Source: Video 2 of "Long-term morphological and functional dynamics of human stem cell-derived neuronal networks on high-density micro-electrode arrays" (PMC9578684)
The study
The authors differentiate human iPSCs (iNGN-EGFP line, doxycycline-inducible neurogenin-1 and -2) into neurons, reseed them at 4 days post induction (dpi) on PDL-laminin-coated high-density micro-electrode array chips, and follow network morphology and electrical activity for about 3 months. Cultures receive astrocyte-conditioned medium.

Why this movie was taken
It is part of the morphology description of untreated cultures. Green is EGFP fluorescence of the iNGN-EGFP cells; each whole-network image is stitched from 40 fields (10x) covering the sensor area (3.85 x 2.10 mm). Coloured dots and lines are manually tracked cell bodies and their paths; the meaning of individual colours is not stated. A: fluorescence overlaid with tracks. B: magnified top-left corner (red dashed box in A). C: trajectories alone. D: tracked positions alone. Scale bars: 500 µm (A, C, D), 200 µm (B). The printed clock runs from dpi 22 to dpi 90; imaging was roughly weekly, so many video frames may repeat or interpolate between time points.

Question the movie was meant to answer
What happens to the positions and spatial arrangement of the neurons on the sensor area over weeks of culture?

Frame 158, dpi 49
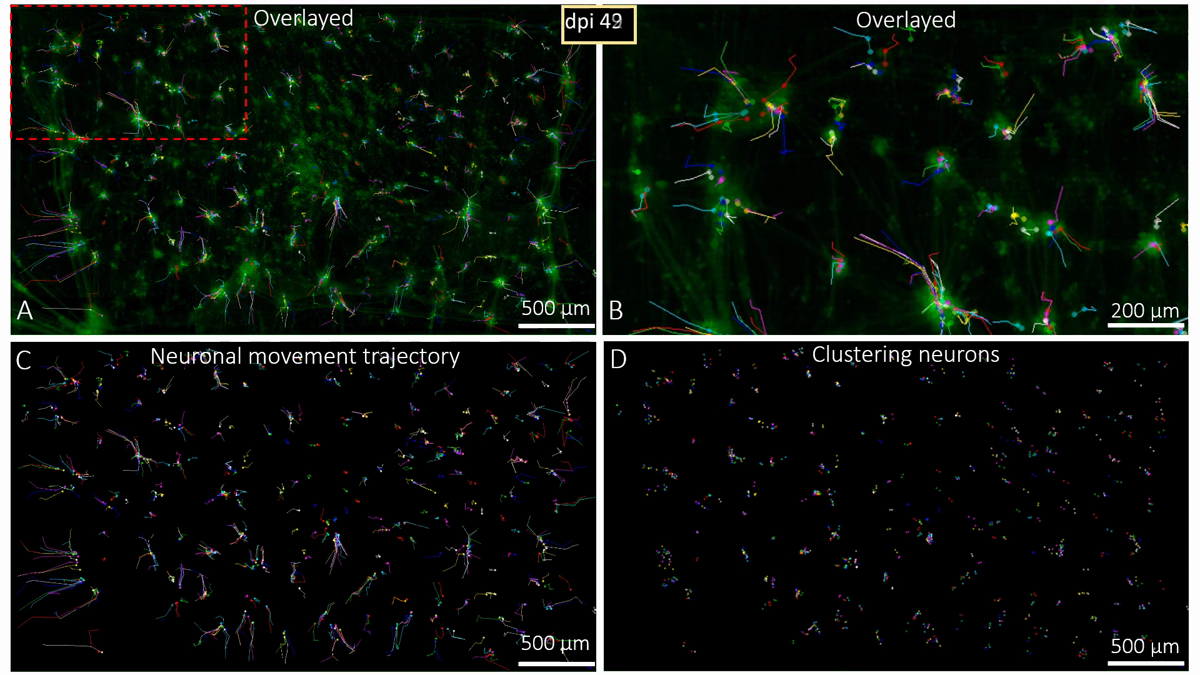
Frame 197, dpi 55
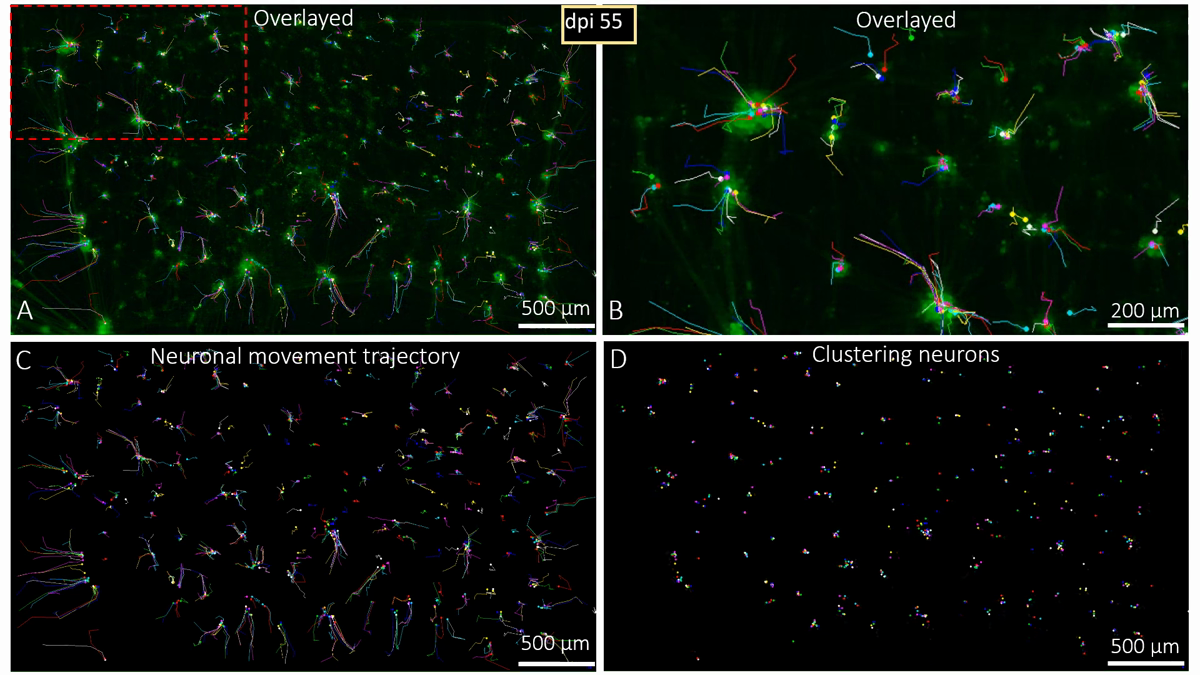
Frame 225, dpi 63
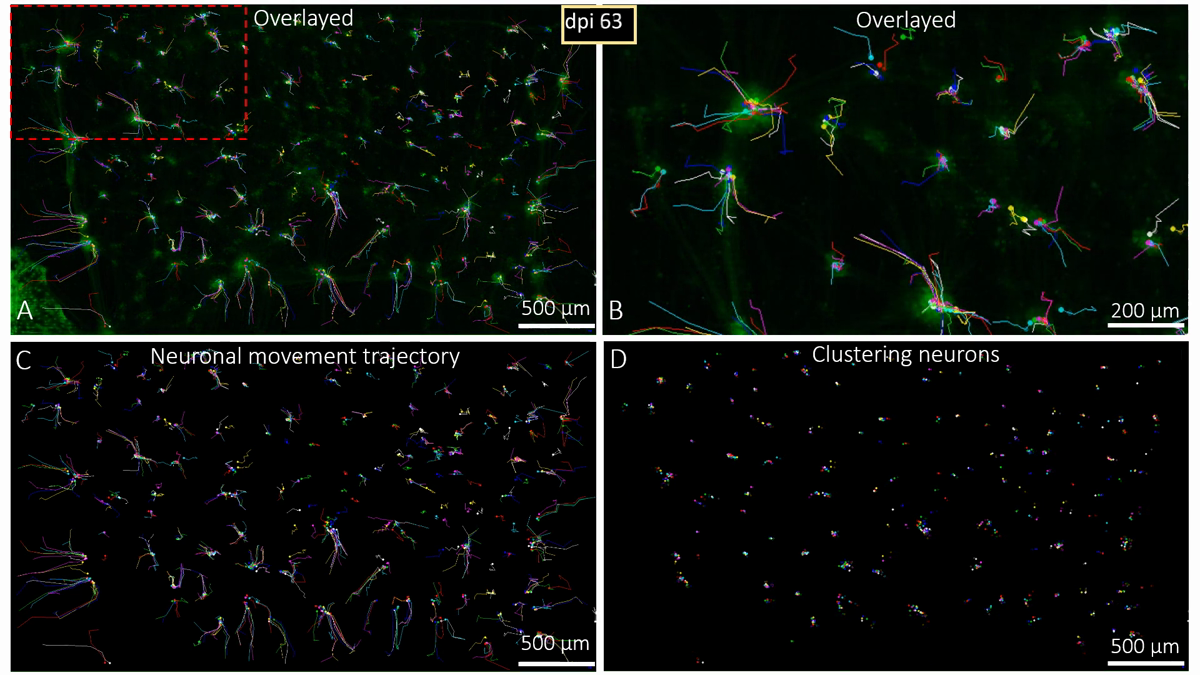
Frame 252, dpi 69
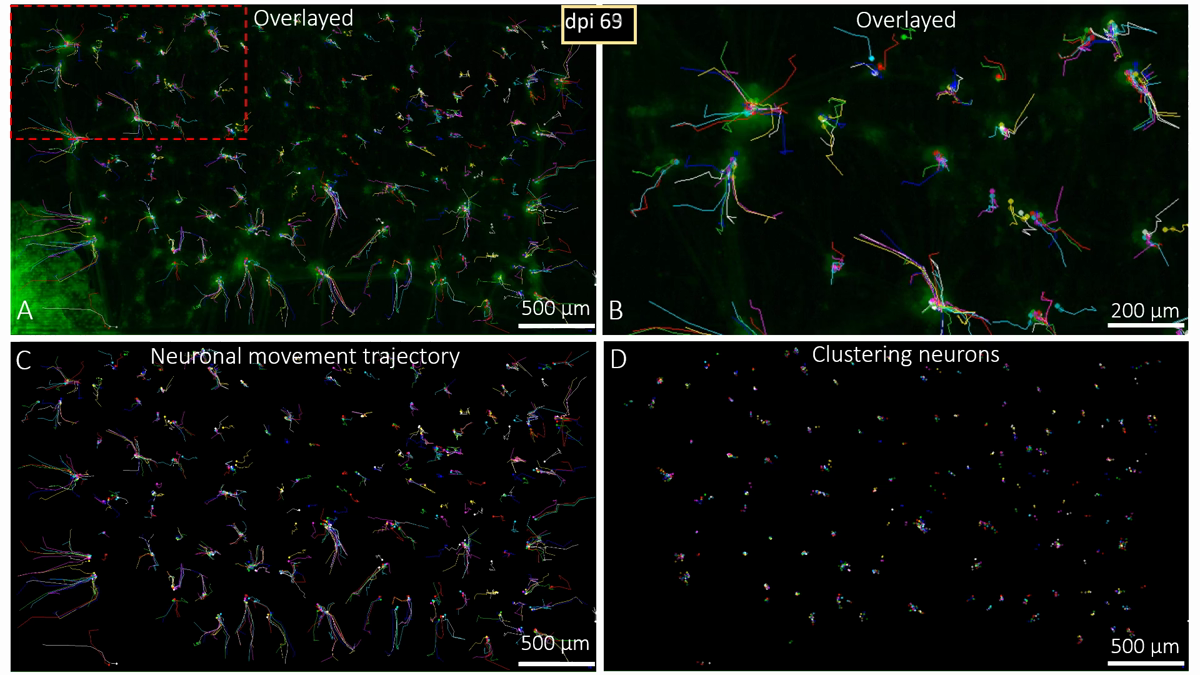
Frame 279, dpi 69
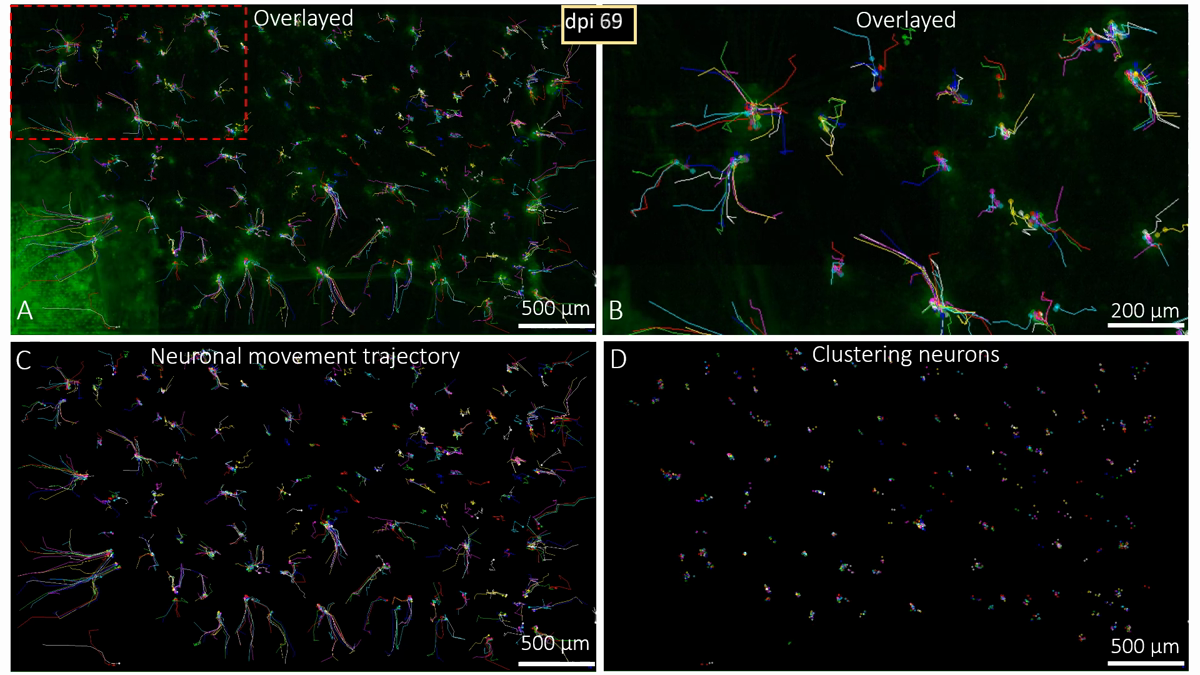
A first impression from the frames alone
Straight strands fan out to the corner before the large EGFP-positive mass enters there. Frames: around dpi 49 a bright aggregate sits on the lower edge, just inside the corner. Several straight EGFP-positive strands run from it outward, to the left border and beyond the imaged area. They dim at dpi 55. At dpi 63 a dense granular mass enters through the same corner, and by dpi 69 it covers the ground the strands crossed. The notes treat the strands and the mass separately. Inference: the strands may have been the route, either as neurite bundles that later cells migrated along or as cables linking the aggregate to tissue beyond the sensor. The order is visible; cause is not. Both could simply reflect a dense cell reservoir outside the corner.

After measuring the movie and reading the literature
Fibre strands precede a spreading corner mass
In one three-month culture of human neurons, straight fibre bundles crossed a corner of the chip before a dense mass of cells spread over the same ground, but the mass came in as a broad front at an angle to the bundles, and similar bundles at three other places on the border were followed by no such mass.

The decisive tests, imaging beyond the sensor and cutting the strands, cannot be run on these data, and there is one chip with one mass entry. Within that limit the sequence is real, and the idea that the strands were the route is not supported, though not excluded.

The movie cross-fades weekly images, so held frames were measured. Straight strands are forming by dpi 42 and are strongly aligned at dpi 49, running from an aggregate on the lower edge up and left to the left border (145 degrees, R 0.74, against R 0.12 at dpi 28). Their dimming at dpi 55 is shared by the whole field. The mass is present at dpi 63 and grows from about 0.08 to 0.37 mm2 by dpi 69. Video 1, from the same chip, shows the same mass.

Three observations weigh against guidance. Bright clumps already sat in the corner at dpi 28, before the strands, though they were not traced to the mass. The mass came in as a broad front that filled the ground between strands. And aligned strands at three of three other border regions were followed by no mass up to dpi 90, so strands are not sufficient; whether they are necessary is unknown.

Some measurements went against a simple reading. The front's angle depends on threshold, so its advance is only oblique to the strands, by 42 to 70 degrees. At dpi 63 the lower edge lies near a strand, and at dpi 69 the front stops just short of the left cable, so bundles may have held it back for a time. By dpi 90 it is past the cable line.

The likely account, inferred, is that dense tissue outside the corner anchored bundles that were pulled straight, and later spread in. Taut bundles linked to soma clustering are known from rat cultures (PMC3222678). The mass may contain active neurons: inside its dpi-69 outline the active fraction is 0.14, 0.26 and 0.40 at dpi 69, 76 and 90, against 0.12, 0.14 and 0.15 elsewhere (day scales differ). The excess is clear from dpi 76, and much of the covered ground is silent at that date. Without markers, residual stem cells, glia and a sliding neuron sheet remain possible.

The paper pictures the strands, mass and activity (Fig. 2; Supp. Figs 1-2), but the text read, including the Discussion, does not discuss the mass. For users, late activity in this corner may come from newly arrived tissue rather than the tracked network (inference).

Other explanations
1. Strands as migration route (about 12%). For: order and overlap in 1 of 1 entries. Against: front oblique to strands by 42-70 deg, no stream along a strand in any weekly image, 3 of 3 other strand regions without mass. Pioneer cells between weekly images are not excluded.
2. Strands pull or bound the mass mechanically (about 20%). For: taut bundles, and tension on bundles is linked to soma migration in rat cultures (PMC3222678); at dpi 63 the lower front edge lies near and roughly along where strands ran, with a faint strand just ahead, and at dpi 69 it stops short of and roughly parallels the left cable, so bundles could have confined it. Against: by dpi 90 it has passed the cable line. No force was measured.
3. What the sheet is (separate question, not ranked): residual proliferating EGFP cells, against which stand Ara-C at 3 dpi and spiking in the area, or a peeled sheet of neurons sliding in, consistent with a sharp edge and with detachment in 3 of 6 chips of the study. No data decide.
4. Pure stitching or display artefact (under 3%): explains the dpi-76 straight edge and dpi-55 dimming, not the mass, which is also in Video 1, Fig. 2A and Supp. Figs 1-2.

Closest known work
Nearest opened: PMC3222678 (passages), rat hippocampal neurons, where straight neurite bundles are taken to be under tension and correlate with soma migration and clustering. Same: taut bundles, clustering. Different: no later dense sheet from outside a recording area. Left as new: only the description of one late mass entering a corner already crossed by bundles.
PMC9578684 (source, opened): pictures both, discusses bundles but not the mass.
PMC5215418 (opened, passages): iNGN neurons on astrocytes with no cell clustering.
PMC6783273, PMC10999686: abstracts from search only; self-organised clustering, and contractile axon bundles.
Searches found no direct match, which is not proof of absence.

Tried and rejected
Checks: orientation dominated by label, border and a wrong crop; redone in a check. Panel A lattice scale rejected as aliased. A check paired Video 3 frames with wrong late dates; redone in a check. Automatic dpi-76 outline rejected (tile scaling); activity outlines are hand-drawn and the dpi-83 map has no morphology of its own. Granule density rejected as a cell count (electrode lattice). Single front angle replaced by a range. Top right corner dropped as control: its cable already dominates. Earlier wording that activity exceeded control from dpi 69 is withdrawn: 0.142 against 0.124 is no clear excess. A bright lobe on the lower edge at dpi 90 adjoins the mass in ground with earlier bundles; not counted as a second entry.

